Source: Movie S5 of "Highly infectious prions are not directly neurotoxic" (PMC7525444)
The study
The authors add brain homogenates from prion-infected or uninfected mice, or purified RML prions, to primary mouse neurons and follow neuronal morphology by live imaging to test for toxicity.

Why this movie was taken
It is the vehicle control for a movie in which purified prions are mixed into the same homogenate. Cortico-hippocampal neurons from embryonic day 17 FVB mice, 10 days in culture, receive uninfected brain homogenate from Prnp0/0 mice (which lack the normal prion protein) at a brain concentration of 10^-4. It is added after 20 hours of baseline recording. Single panel, label-free phase contrast in greyscale, 20x objective, with no fluorescent markers; the study measures neurite length from such images. One image every 4 h; the printed clock runs from 0d 0h to 3d 20h. Scale bar 100 µm.

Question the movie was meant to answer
Do the neuronal cell bodies and neurites change after the homogenate is added, compared with the baseline period, and if so how and when?

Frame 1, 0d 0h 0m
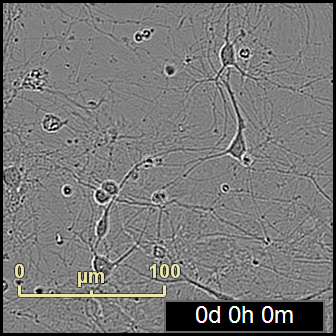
This is a network of cortico-hippocampal neurons, ten days out of the embryonic brain, when such cells normally have distinct axons and dendrites and are building synapses. Microtubules and neurofilaments hold the neurites open, motors carry mitochondria and membrane along them, and all of this depends on ATP and tight calcium control. When that support fails, neurites typically bead, fragment or retract, often before the cell body dies, so continuous neurites are a sensitive readout of health.

These wild-type neurons should carry normal prion protein, but the homogenate they will receive at 20 hours comes from brains that lack it. Any later change would therefore reflect brain material, handling or culture age, not prions.

At baseline the surviving network looks intact. Two neurons in the upper half have smooth, angular bodies and tapering processes, joined by a thick, unbroken neurite path; a spindle-shaped body and another polygonal one extend processes lower down, over a mesh of fine neurites. The culture already carries some loss: granular, clumped remnants lie at the left, and several rounded, refractile bodies, including a touching pair on the long neurite, are probably dying or poorly attached cells. A pale round cell at the left edge, with a trail of granules beside it, is instead low and well attached, perhaps glial, so granularity alone is part of the baseline. These features predate treatment and must not be charged to the homogenate.

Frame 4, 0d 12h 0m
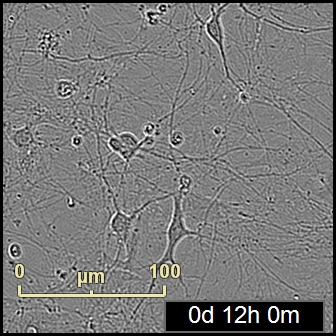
The neurons are actively rearranging their cell bodies, still before any homogenate is added. After allowing for a shift of the whole field, the lower of the two upper neurons has travelled tens of micrometres along the thick neurite toward its partner, fastest in the first four hours, leaving a thin trailing process. The spindle-shaped body has likewise moved up against the touching pair, forming a compact cluster. A large multipolar neuron has moved in beside the polygonal one, then slowed and lengthened.

In other neurons, dynein and actomyosin move the nucleus and body along an existing process. Here, tension in neurites holding weakly attached bodies could do the same; the movie cannot separate the two.

Processes stretch and are re-routed, but fine neurites remain plentiful. The pair now looks smooth and angular, so my earlier reading of it as dying was probably wrong. Movement or clustering alone therefore cannot count as toxicity later.

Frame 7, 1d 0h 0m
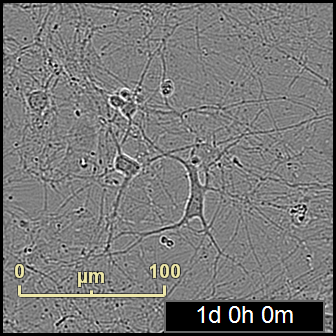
The first image after homogenate is due, about four hours past the 20-hour mark, shows the lower neurons still remodelling without injury, but it also shows an abrupt local clearing. The large multipolar neuron was already bending its upper process into an arch before 20 hours; since then its lower branch toward the polygonal neuron has become thick and continuous, probably through cytoskeletal assembly or bundling with another neurite. The polygonal neuron has moved about 10 µm toward the cluster, whose cells have packed more compactly. Their bodies stay angular, and most of the fine mesh around them is unbroken.

Several rounded bodies and a granular remnant present at 20 hours are gone, and a new granular clump and a small doublet lie near the multipolar neuron. The upper neuron that travelled during baseline has its body just out of view, but the ground its trailing process crossed is still visible, and that process is missing along with the round body on it, while what looks like a farther stretch of the same neurite remains. Fluid added with the homogenate probably swept off loose material and may have torn this process. The neuron could instead have pulled it in, or the neurite could have broken from injury; with four hours between images the movie cannot tell these apart.

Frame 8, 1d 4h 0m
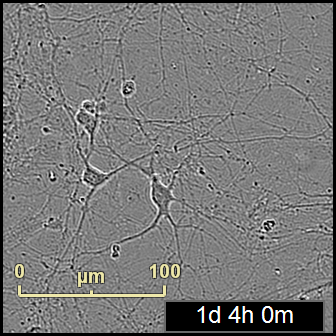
About eight hours after the homogenate was due, the network is still remodelling rather than degenerating. Allowing for field drift, the large multipolar neuron has pulled the base of its body about 10 µm up toward its upper process, so the body is shorter and broader, reversing its earlier lengthening. Its arched upper process has straightened, while its lower branches have drawn out and remain continuous. This probably reflects actomyosin pulling and neurite tension redistributing around weak attachments. Injury usually rounds the body and beads or breaks its processes, which these main branches do not show.

The polygonal neuron stays angular, its process crossing the multipolar neuron's as a smooth, straight line, and the cluster keeps a thick tapering process toward it. The doublet now touches the lower branch, whereas the granular clump has kept its place, so it is probably attached. Some fine neurites near the clump look beaded, but similar dots were present before, so this is not clear new damage.

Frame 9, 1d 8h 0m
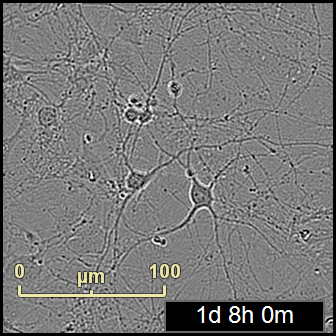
About twelve hours after the homogenate was due, the compact cluster shows the first change that could be injury among the cells still in view, while its neighbours hold up. Its polygonal cell has lost its taper, and the cluster is now made of rounded, refractile bodies. Thin strands toward the polygonal neuron replace the thick process, and its sideways neurite looks beaded and interrupted. Cytoskeletal collapse and loosening adhesion could cause this. But the cluster also sits several micrometres nearer its straight, unbroken upper neurite, so tension may have pulled the cells up and off the substrate. One image cannot tell dying from detaching.

The multipolar neuron instead keeps an angular body with a distinct nucleus. Its base has pulled up about another 5 µm and its two lower branches arch smoothly. A small dark, rounded body sits at the root of its upper process; a refractile body already rode on this process before 20 hours, so this is probably the same attached remnant rather than a new swelling. The polygonal neuron looks rounder, but its main process is continuous. The granular clump has shifted about 7 µm, weakening my claim that it was attached.

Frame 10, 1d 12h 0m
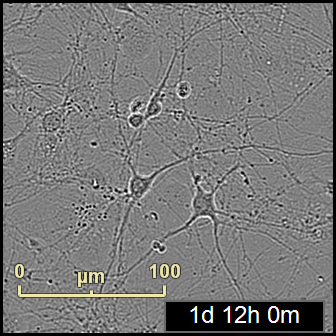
About sixteen hours after the homogenate was due, the cluster cells are separating rather than disintegrating, which weakens my injury reading. One cell now tapers again into the thick, unbroken upper neurite, while its two companions remain round and refractile. Renewed spreading and adhesion could restore the taper; dying cells rarely recover such shape, though the round pair remains uncertain.

The polygonal neuron is also angular again, with a distinct nucleus and continuous processes, so its rounding was transient. The multipolar neuron looks broader and less sharply outlined, probably flatter or slightly out of focus. Its left lower branch has pulled straight, consistent with rising tension. The rounded remnant at its upper process now reads as an irregular dark clump, but the process continues past it.

A patch of dark granules has appeared beside the polygonal neuron, with no cell body visible there before. It could be fragmented fine neurites, settled homogenate or granules in a flat glial cell; this image cannot distinguish them.

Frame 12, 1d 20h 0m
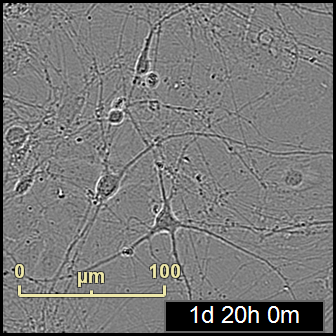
About twenty-four hours after the homogenate was due, the neurons are still moving and reshaping rather than degenerating. The tapering cell has left its round companions, going from about 15 to 36 µm away along its upper neurite at a steady 20 µm or so per four hours over the dish, and is now a slender spindle. The round companions, and the point where the polygonal and multipolar neurons' upper processes cross, have each shifted roughly 15 µm in much the same direction. Part of the cell's trip is therefore probably a pull shared across the upper mesh; in cultured locust networks, tension along neurites drags cell bodies and gathers neurites into bundles (PMC3904852). The refractile pair stays round and remains uncertain.

The multipolar neuron has contracted into a compact triangle. Its upper process is straight, and a faint right-hand branch has become a thick, continuous arch, probably through microtubule addition or bundling with other neurites. The doublet still sits on its lower left branch without breaking it.

The polygonal neuron has become oval and granular. Mild swelling or partial lifting could explain this, but its long processes remain continuous.

The granule patch dispersed within four hours, making fixed neurite fragments less likely than loose particles or the contents of a motile flat cell.

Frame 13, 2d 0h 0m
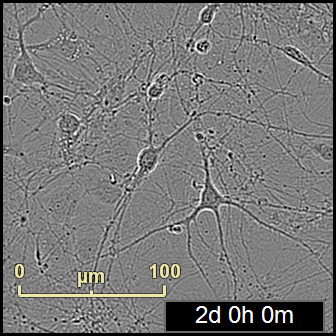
About twenty-eight hours after the homogenate was due, the upper part of the neurite mesh is sliding over the dish as a sheet, without general neurite breakdown. The polygonal neuron, the crossing of its upper process with the multipolar neuron's, and the round pair have each moved about 10–13 µm toward the upper left in four hours, while the pale granular cell attached at the left has stayed in place. Shared neurite tension overcoming weak adhesion would explain a movement common to cells and neurites. The spindle cell has gone farther, about 25 µm along its upper neurite, but has shortened into a refractile oval, and the nearby round body followed by about 14 µm. Travel alone is therefore weak evidence of life.

The multipolar neuron keeps its compact triangle, and a faint process beneath its left branch now reads as a thick, continuous one, probably through microtubule addition or bundling, although the scale label hid part of it before. Its upper process is harder to follow beyond the dark clump, which could mean local thinning or a break. Small swellings dot other branches, but they remain continuous.

The polygonal neuron stays oval and granular, with long processes intact, so its swelling or partial lifting has not progressed to collapse. A broad, angular neuron newly in view at the left looks healthy.

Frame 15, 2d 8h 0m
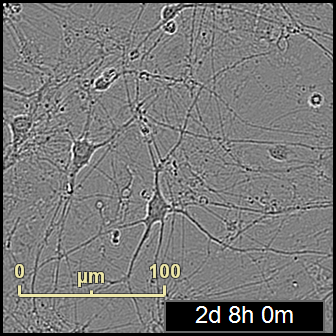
About thirty-six hours after the homogenate was due, the main neurons have recovered shape rather than degenerated, while the upper mesh has gone on sliding. The polygonal neuron has travelled about 20 µm over the dish, the neurite crossing about 13 µm and the refractile pair about as far, against about 6 µm for the multipolar neuron and almost nothing for the attached pale cell at the left. Over the same interval the polygonal neuron changed from oval to angular, starting in the first four hours, with tapering processes at both ends. Renewed spreading and adhesion, or stretching by the same pull, would explain this, and such reversibility argues against progressive swelling.

The multipolar neuron has drawn its lower-left trunk into the body, so two branches that shared it now leave almost directly from the soma, probably through actomyosin contraction. Its left branch is thinner but continuous. The doublet now lies several micrometres below that branch but has shifted with it, so it is probably loosely tethered. The upper process now runs past the clump to the neurite crossing, so my suspected break was probably poor contrast.

The spindle cell has slowed to about 10 µm in eight hours while its round follower closed from about 20 to 10 µm, so they are not simply hauled together.

Near the left branch, fine strands now carry small bulbs. They could be retraction bulbs, growth cones or glial protrusions, and are the one local hint of injury.

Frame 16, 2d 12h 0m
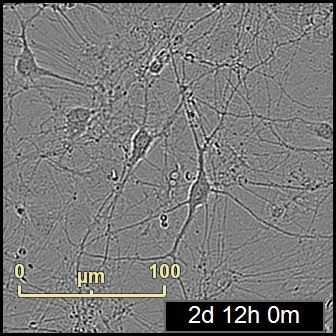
About forty hours after the homogenate was due, the two main neurons are still alive in shape and still pulling on their network. The polygonal neuron has swung back about 10 µm toward the multipolar one and become a narrower spindle with a clear nucleus, which extends its recovery and ends its run toward the upper left. The multipolar neuron's body has narrowed and lengthened with hardly any shift over the dish, in line with its thick lower-left branch. That branch forks into unbroken processes, but the branch beside it is now only thin parallel strands, probably through unbundling or loss of cytoskeletal mass.

The bulbed strands have not spread, which weakens their reading as local injury.

The granular, poorly outlined body at the left is the pale, attached cell that has been there since the first image, perhaps a flat glial cell, so its granules are not new damage. It has shifted several micrometres in the same direction as the polygonal neuron, as if the two share tension. Beyond it, the broad neuron first seen at 2d 0h keeps its place and smooth body, and its right-hand process now reads as a long, continuous one.

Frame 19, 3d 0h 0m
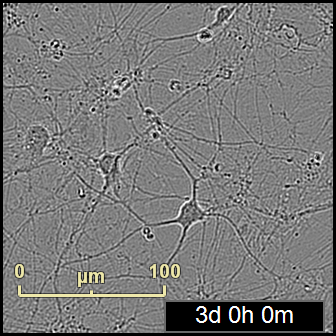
About fifty-two hours after the homogenate was due, the two main neurons have diverged, one settling into a stable form and one perhaps weakening. The multipolar neuron has turned from a spindle into an angular star with tapering, unbroken branches. Its body has crept about 15 µm over the dish, away from the polygonal neuron, which has stayed in place; the separation was fastest in the middle four hours. Its left branch has thickened and bent to a fork, one arm running up toward the polygonal neuron. Neurite zippering or transferred tension would explain this, and it needs an intact cytoskeleton.

The polygonal neuron has shortened over the last eight hours, with dark granules along its edge, and its lower process is harder to follow. Early retraction or injury is possible, but it has recovered before. The refractile pair looks more irregular, probably dying.

The attached granular cell at the left briefly regained a clear oval outline, then blurred again without leaving its place. It has looked granular since baseline, so this is probably focus or a change in its thickness rather than decline. Most of the fine mesh persists, so any loss is local.

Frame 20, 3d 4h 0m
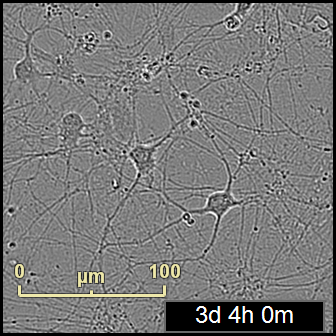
About fifty-six hours after the homogenate was due, the polygonal neuron is recovering again, which weakens my suggestion that it was retracting. Its upper process now sweeps as a thick, unbroken curve to the granular clump on the multipolar neuron's upper process, and its lower process is easy to follow well beyond the soma. Renewed spreading or bundling with neighbouring neurites probably explains this, although the body remains granular, with dark dots along its edge.

The multipolar neuron stays angular, but the distance from its body to the left fork has shortened by roughly 8 µm, and its straight upper process has bowed outward. Actomyosin pulling and redistributed tension could do both. Its right-hand arch is no longer a distinct thick branch, only faint strands, so unbundling or local loss is possible.

The clump has resolved into separate round, dark bodies, which suggests a fragmenting cell or loosened debris, yet the neurite passing it continues. Damage still looks local, not network-wide.

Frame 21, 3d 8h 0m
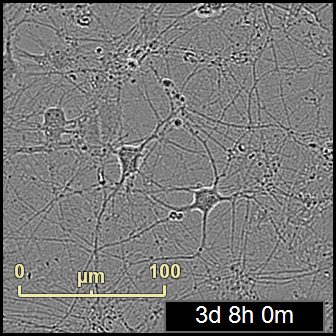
About sixty hours after the homogenate was due, both main neurons look better defined, and tension across their shared network is still being redistributed. The polygonal neuron has lost its blurred, dotted edge and become angular again, with a sharp outline and a body about 4 µm farther down its lower process. Its upper process stays thick and unbroken. Renewed adhesion and cytoskeletal pulling probably explain this third recovery of shape.

The multipolar neuron now has a squarer body, joined at its upper left corner by a distinct process that was only a faint strand before, through bundling or capture of an existing neurite. Its left branch has pulled straight, losing its bend. Its right-hand process is distinct again, so my suggestion of local loss there was probably wrong.

The dark bodies on the upper process have spread into a row, and a granular cluster to its right has loosened. Both suggest debris or fragmenting cells, but the neurites beside them continue.

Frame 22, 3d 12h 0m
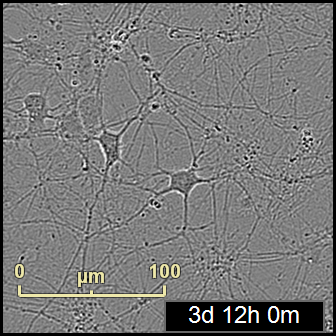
About sixty-four hours after the homogenate was due, the multipolar neuron is still rebuilding its arbor. The end of its lower branch, which had bent sharply toward the left, now carries a distinct side process roughly 18 µm long running right, to the nearest of the straight vertical strands. Outgrowth supported by new microtubules could cover that in four hours, but capture or zippering of a faint existing neurite would look the same. The bend has relaxed, and the right-hand process turns at a sharper corner into a clearer strand, probably through redistributed tension. The upper process looks thinner near the soma but can still be traced.

The polygonal neuron keeps its angular body and unbroken upper process, so its recovery has held. A pale, smooth-edged oval cell has become visible between it and the attached granular cell at the left, where only vague texture showed before; it is probably a flat glial cell moving in or thickening beneath the neurites.

Neurites converge on the granular patch below, perhaps another flat glial cell or an adhesive anchor rather than debris alone. The dark bodies along the upper process persist, without breakdown spreading from them.

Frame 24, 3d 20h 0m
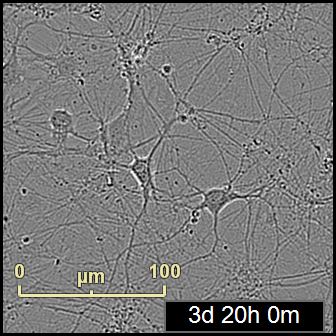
About seventy-two hours after the homogenate was due, at the end of the movie, both main neurons are still alive in shape and still re-routing neurites. Their bodies remain angular and almost the same distance apart, though the polygonal one is slimmer. The multipolar neuron's right-hand corner rounded into a smooth arch in the first four hours. Its upper-left process then gained a kink toward the polygonal neuron, probably through slackening and zippering with a neighbouring neurite. The side process on its lower branch is gone, so it was a transient sprout or borrowed neurite, not lasting growth.

The attached granular cell at the left has kept its place but is rounder and has lost one of its two right-hand processes, which suggests local retraction. The pale oval cell beside the polygonal neuron was still distinct four hours ago and can no longer be made out, and the strand that ran along its flank has bowed and looks beaded. The cell probably flattened or withdrew and let the strand go slack; early neurite injury or debris riding on the strand is also possible.

Overall, the neurons that stayed in view show remodelling and local loss, some predating treatment, but no network-wide neurite breakdown after homogenate. One field cannot exclude mild toxicity.

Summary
The neurons form a network in which cell bodies hang between adherent neurites. Microtubules, actomyosin tension and adhesion together probably set their shapes. Before homogenate was due at 20 h, cell bodies were already travelling along neurites, and granular remnants showed earlier loss. Between 0d 20h and 1d 0h several loose bodies and one upper neuron's trailing process disappeared at once; that neuron was not seen when its last position returned to view at 1d 20h. At 1d 8h a cluster of cells rounded up; one cell tapered again by 1d 12h and travelled along its neurite until about 2d 0h, while its refractile companions probably died later. From about 1d 12h to 2d 8h the upper mesh slid over the dish, carrying the polygonal neuron, and then largely stopped. The polygonal neuron alternated between oval or granular and angular forms, recovering at 1d 12h, 2d 8h and 3d 4h–3d 8h. The multipolar neuron contracted into a triangle by 1d 20h, became star-shaped by 3d 0h, and kept re-routing its branches until 3d 20h. Late changes were local: granular clumps persisted or loosened, and a strand looked beaded. The granular cell at the left had been there since the first image; it lost one process at the end. Two main neurons stayed angular with continuous neurites, and many fine neurites remained.

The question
Yes, bodies and neurites change after homogenate, but mostly by movement, reshaping and re-routing, which had begun during baseline (0d 0h–0d 12h). The one abrupt change is the local clearing seen at 1d 0h, in the interval when fluid was added; mechanical disturbance is the likeliest cause, but one neuron's loss or injury cannot be excluded. I saw no network-wide beading or retraction by 3d 20h. By comparison, the study's movie of infected homogenate shows granular bodies and broken, beaded neurites across the field by 1d 4h, which does not happen here. Local rounding from 1d 8h may be injury, culture ageing or detachment. The movie answers partly. Frames 1d 8h, 2d 0h, 3d 4h and 3d 20h show the preserved main neurons. A jumping field of view, only five baseline intervals, no viability marker and no untreated field mean that mild toxicity, and any cause of the local loss, remain unresolved.

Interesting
1. The upper mesh moves as a sheet. Between 1d 0h and 2d 8h a neurite crossing climbed about 50 µm over the dish and the polygonal neuron moved about 35 µm, fastest between 1d 16h and 2d 4h, while a cell attached at the left stayed put. Neurite tension overcoming adhesion would explain this, as it drags cell bodies in cultured locust networks (PMC3904852); rat cortical neurons in culture also go on clustering until about 15 days (PMC6783273). Zippering may have moved the crossing too. I am confident of the movement, not the mechanism. Cutting neurites with a laser, or inhibiting myosin II or dynein, with beads fixed to the dish, would help separate hauling from active migration.

2. The polygonal neuron repeatedly rounds and recovers. Transient swelling or partial detachment could explain this, so a single image could overcall toxicity. I am fairly sure of the reversals, less so of the cause. Faster imaging with a volume dye, calcium indicator, adhesion marker and membrane-impermeant death dye would test it.

3. Pale cells lie among the neurites: one attached at the left throughout, one visible beside the polygonal neuron only at 3d 12h–3d 16h, and perhaps one in the granular patch where neurites converge (3d 4h–3d 20h). They may be flat glia that anchor or bend neurites; I am unsure. GFAP, Iba1 and neuronal staining after imaging would identify them, and sparse membrane labelling would separate zippering from growth.

